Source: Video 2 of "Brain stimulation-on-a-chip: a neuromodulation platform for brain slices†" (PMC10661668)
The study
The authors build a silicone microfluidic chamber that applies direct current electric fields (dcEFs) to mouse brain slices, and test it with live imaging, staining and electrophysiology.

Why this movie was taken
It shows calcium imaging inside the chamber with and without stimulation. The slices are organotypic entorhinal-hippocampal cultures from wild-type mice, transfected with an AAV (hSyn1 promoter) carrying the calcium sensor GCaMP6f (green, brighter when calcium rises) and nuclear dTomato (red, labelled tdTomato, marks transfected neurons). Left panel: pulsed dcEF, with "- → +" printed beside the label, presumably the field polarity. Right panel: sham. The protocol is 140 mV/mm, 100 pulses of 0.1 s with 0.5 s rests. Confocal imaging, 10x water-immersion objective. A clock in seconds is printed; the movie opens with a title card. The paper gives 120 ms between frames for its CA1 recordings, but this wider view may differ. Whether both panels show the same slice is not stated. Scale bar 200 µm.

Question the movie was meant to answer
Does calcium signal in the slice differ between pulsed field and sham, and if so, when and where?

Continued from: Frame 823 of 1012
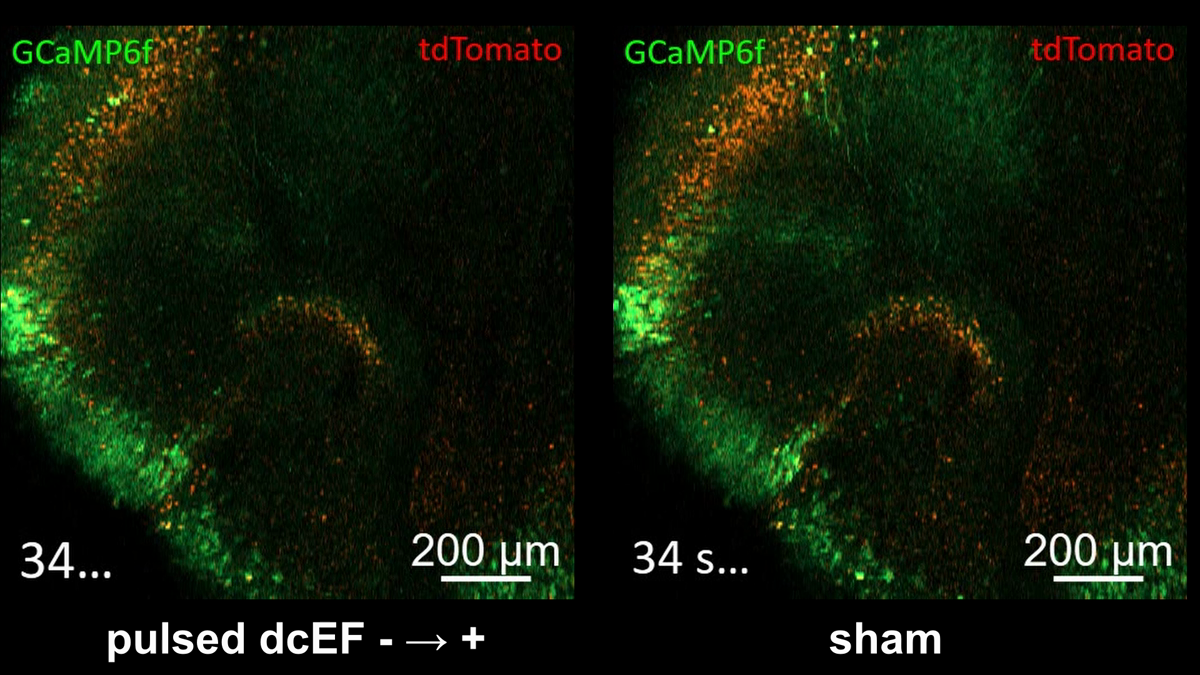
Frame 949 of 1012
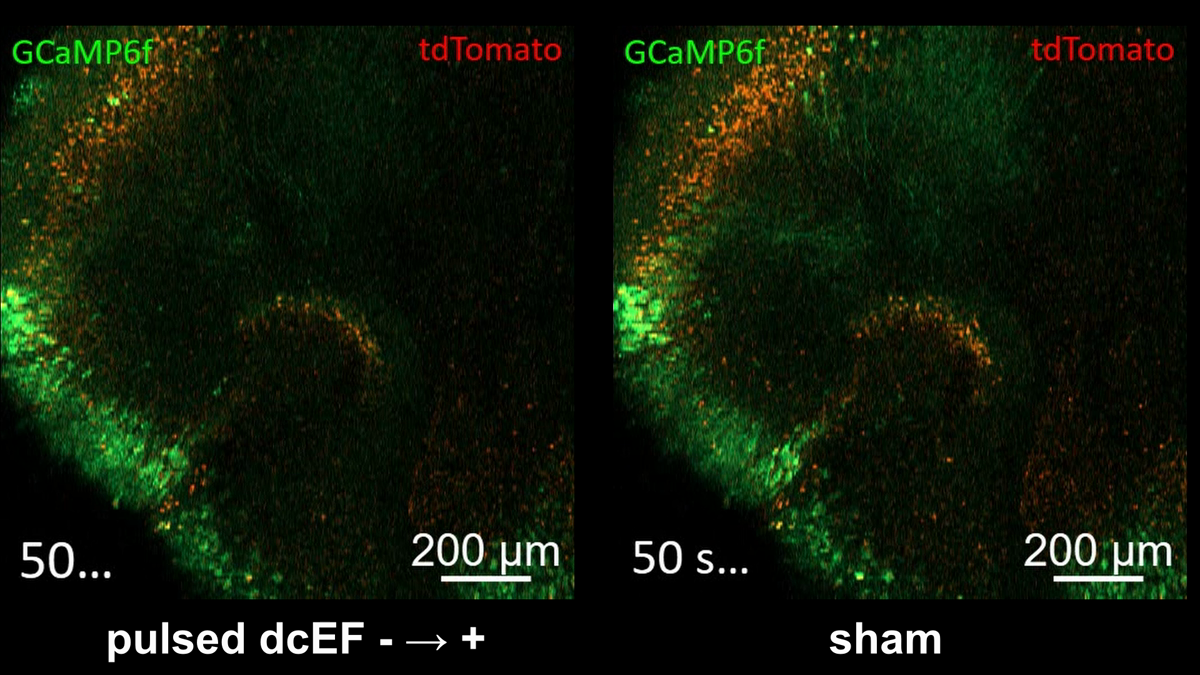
The circuit goes on responding in the pulsed recording, but more sparsely. After weak flicker from 34 to 43 s, the deep dendritic patch flashes three more times at about 43.5, 45 and 46 s, raising its GCaMP6f by 70 to 90 percent, and then falls quiet to 50 s. The strip of neuropil beyond the dentate gyrus brightens with it, and tdTomato does not. These flashes are smaller than the earliest ones, so synaptic output may be tiring, although slow drift out of plane would also shrink them.

Nearly ten further transients appear in single neurons, mostly in the upper pyramidal layer. Some belong to cells that had fired earlier, so the same neurons can be recruited repeatedly. Hilar or CA3 cells and processes just inside the dentate arc also rise slowly from about 34 to 40 s, a slower response than the flashes, which suggests longer firing or calcium building up in that recurrent region. The bright pyramidal group only declines gently, as in sham.

Sham shows neither flashes nor cell transients; its fading bright cells and processes beside the pyramidal layer change smoothly, as drift would produce. The pulses therefore go with intermittent, spatially patterned recruitment, not with a burst of the whole circuit.

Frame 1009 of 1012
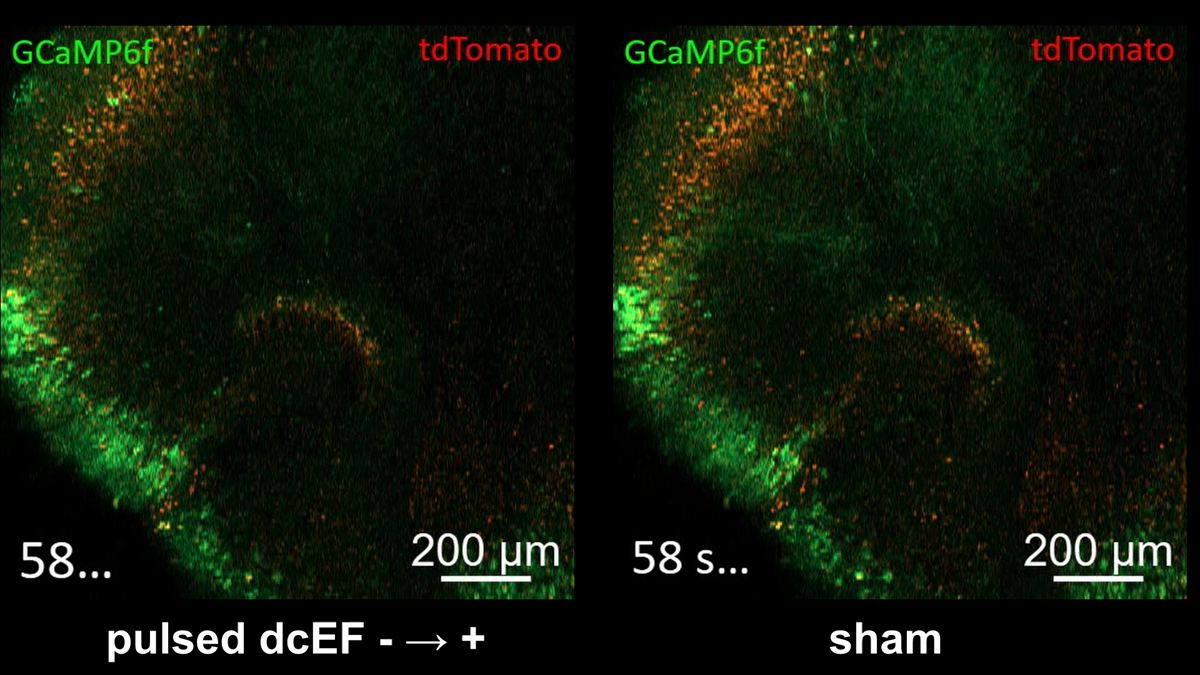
The circuit falls nearly silent at the end: from 50 to 58 s the pulsed recording shows no new single-cell transients and only two faint flickers of the deep dendritic patch, near 53.5 and 55 s, each at most a third above its floor. Neurites and pyramidal cells that had been active repeatedly no longer respond visibly. The pulse train may have ended, if it began before this clock's zero; alternatively, transmitter depletion, inhibition or inactivated sodium channels may have reduced the response under continuing pulses. Slow drift dims the tissue as well, but it cannot by itself remove flashes and somatic transients so completely.

The bright pyramidal group still glows under pulses and sham alike, having declined only slowly in both, so its brightness is probably a lasting property of those cells, not a product of the field.

In sham, the short strand of cells or processes running from the bright group toward the dentate arc gradually fades, and tdTomato weakens there too, so drift probably explains it better than falling calcium. Sham ends without a shared rise, which makes the activity seen under pulses harder to call spontaneous. Linking each flash to a pulse would still need pulse times marked on the recording.

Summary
Hippocampal pyramidal and dentate neurons excite one another while interneurons restrain them. GCaMP6f reports the calcium that enters when they fire, and nuclear tdTomato marks transfected cells. During baseline (0 to 58 s) the circuit showed no population burst, only isolated transients in about three pyramidal-layer neurons, one of which fired repeatedly. A group of pyramidal-layer neurons, probably near CA2/CA3, stayed bright, while the neighbouring stretch, probably CA1, was dominated by tdTomato. The focal plane drifted slowly throughout.

With pulses, the circuit became intermittently active. Neurites deep in the dendritic layer flashed for about one image at a time, in clusters at 0 to 15 s, 23 to 25 s, 31 to 33 s and 43 to 46 s, often doubling their signal early on. A strip of neuropil beyond the dentate gyrus flashed in step. About 30 cells, nearly all in the upper pyramidal layer, gave roughly 40 separate transients, most often between 25 and 34 s. After 50 s almost nothing was left. Sham showed neither flashes nor cell transients. A field this strong could polarize aligned cells by up to tens of millivolts [PMC3704781], so it probably brings neurons and terminals close to threshold, while inhibition may keep a full burst from forming; neither was measured.

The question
Yes, the two recordings differ. Under pulses, the dendritic patch fluctuated quickly by 28% of its mean (standard deviation after removing slow trends), against about 1% in sham and in baseline, while tdTomato did not flash. The difference is present from the first pulsed image (frame 567), strongest up to about frame 683, renewed around frames 741 to 759, 807 to 817 and 899 to 919, and nearly gone after frame 949. It lies in the deep dendritic layer, the strip beyond the dentate gyrus and scattered pyramidal somata; the bright pyramidal group changed little. The tissue pattern at the end of sham closely matches the start of the pulsed recording, so sham was probably taken just before it in the same slice, and a change of plane cannot explain the flashes. Limits remain: one pair of recordings, pulse times not marked, and images about 0.63 s apart against pulses probably every 0.6 s. Locking to single pulses therefore cannot be judged, and a spontaneous change of network state between recordings is unlikely but not excluded.

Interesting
First, the flashes often come in every second image, about 1.3 s or two pulse intervals apart, and in clusters separated by several seconds. The network may answer alternate pulses because it is briefly refractory, or imaging near the pulse rate may create the pattern. Imaging at 20 Hz or faster with pulse times recorded would decide.

Second, neurite flashes and somatic transients are loosely coupled: the patch and the strip beyond the dentate gyrus follow each other almost perfectly, while single somata fire at their own times. Axon terminals polarize several times more than somata in uniform fields [PMC10842743], so fibres may be driven directly and somata through synapses. I have moderate confidence in the pattern and low confidence in the cause. Glutamate-receptor blockers, tetrodotoxin and reversed polarity would test it.

Third, activity stopped after about 50 s. The train may have started before the clock, or the circuit may have tired. Recording the stimulus with the images, and extending the recording past the train, would separate these.

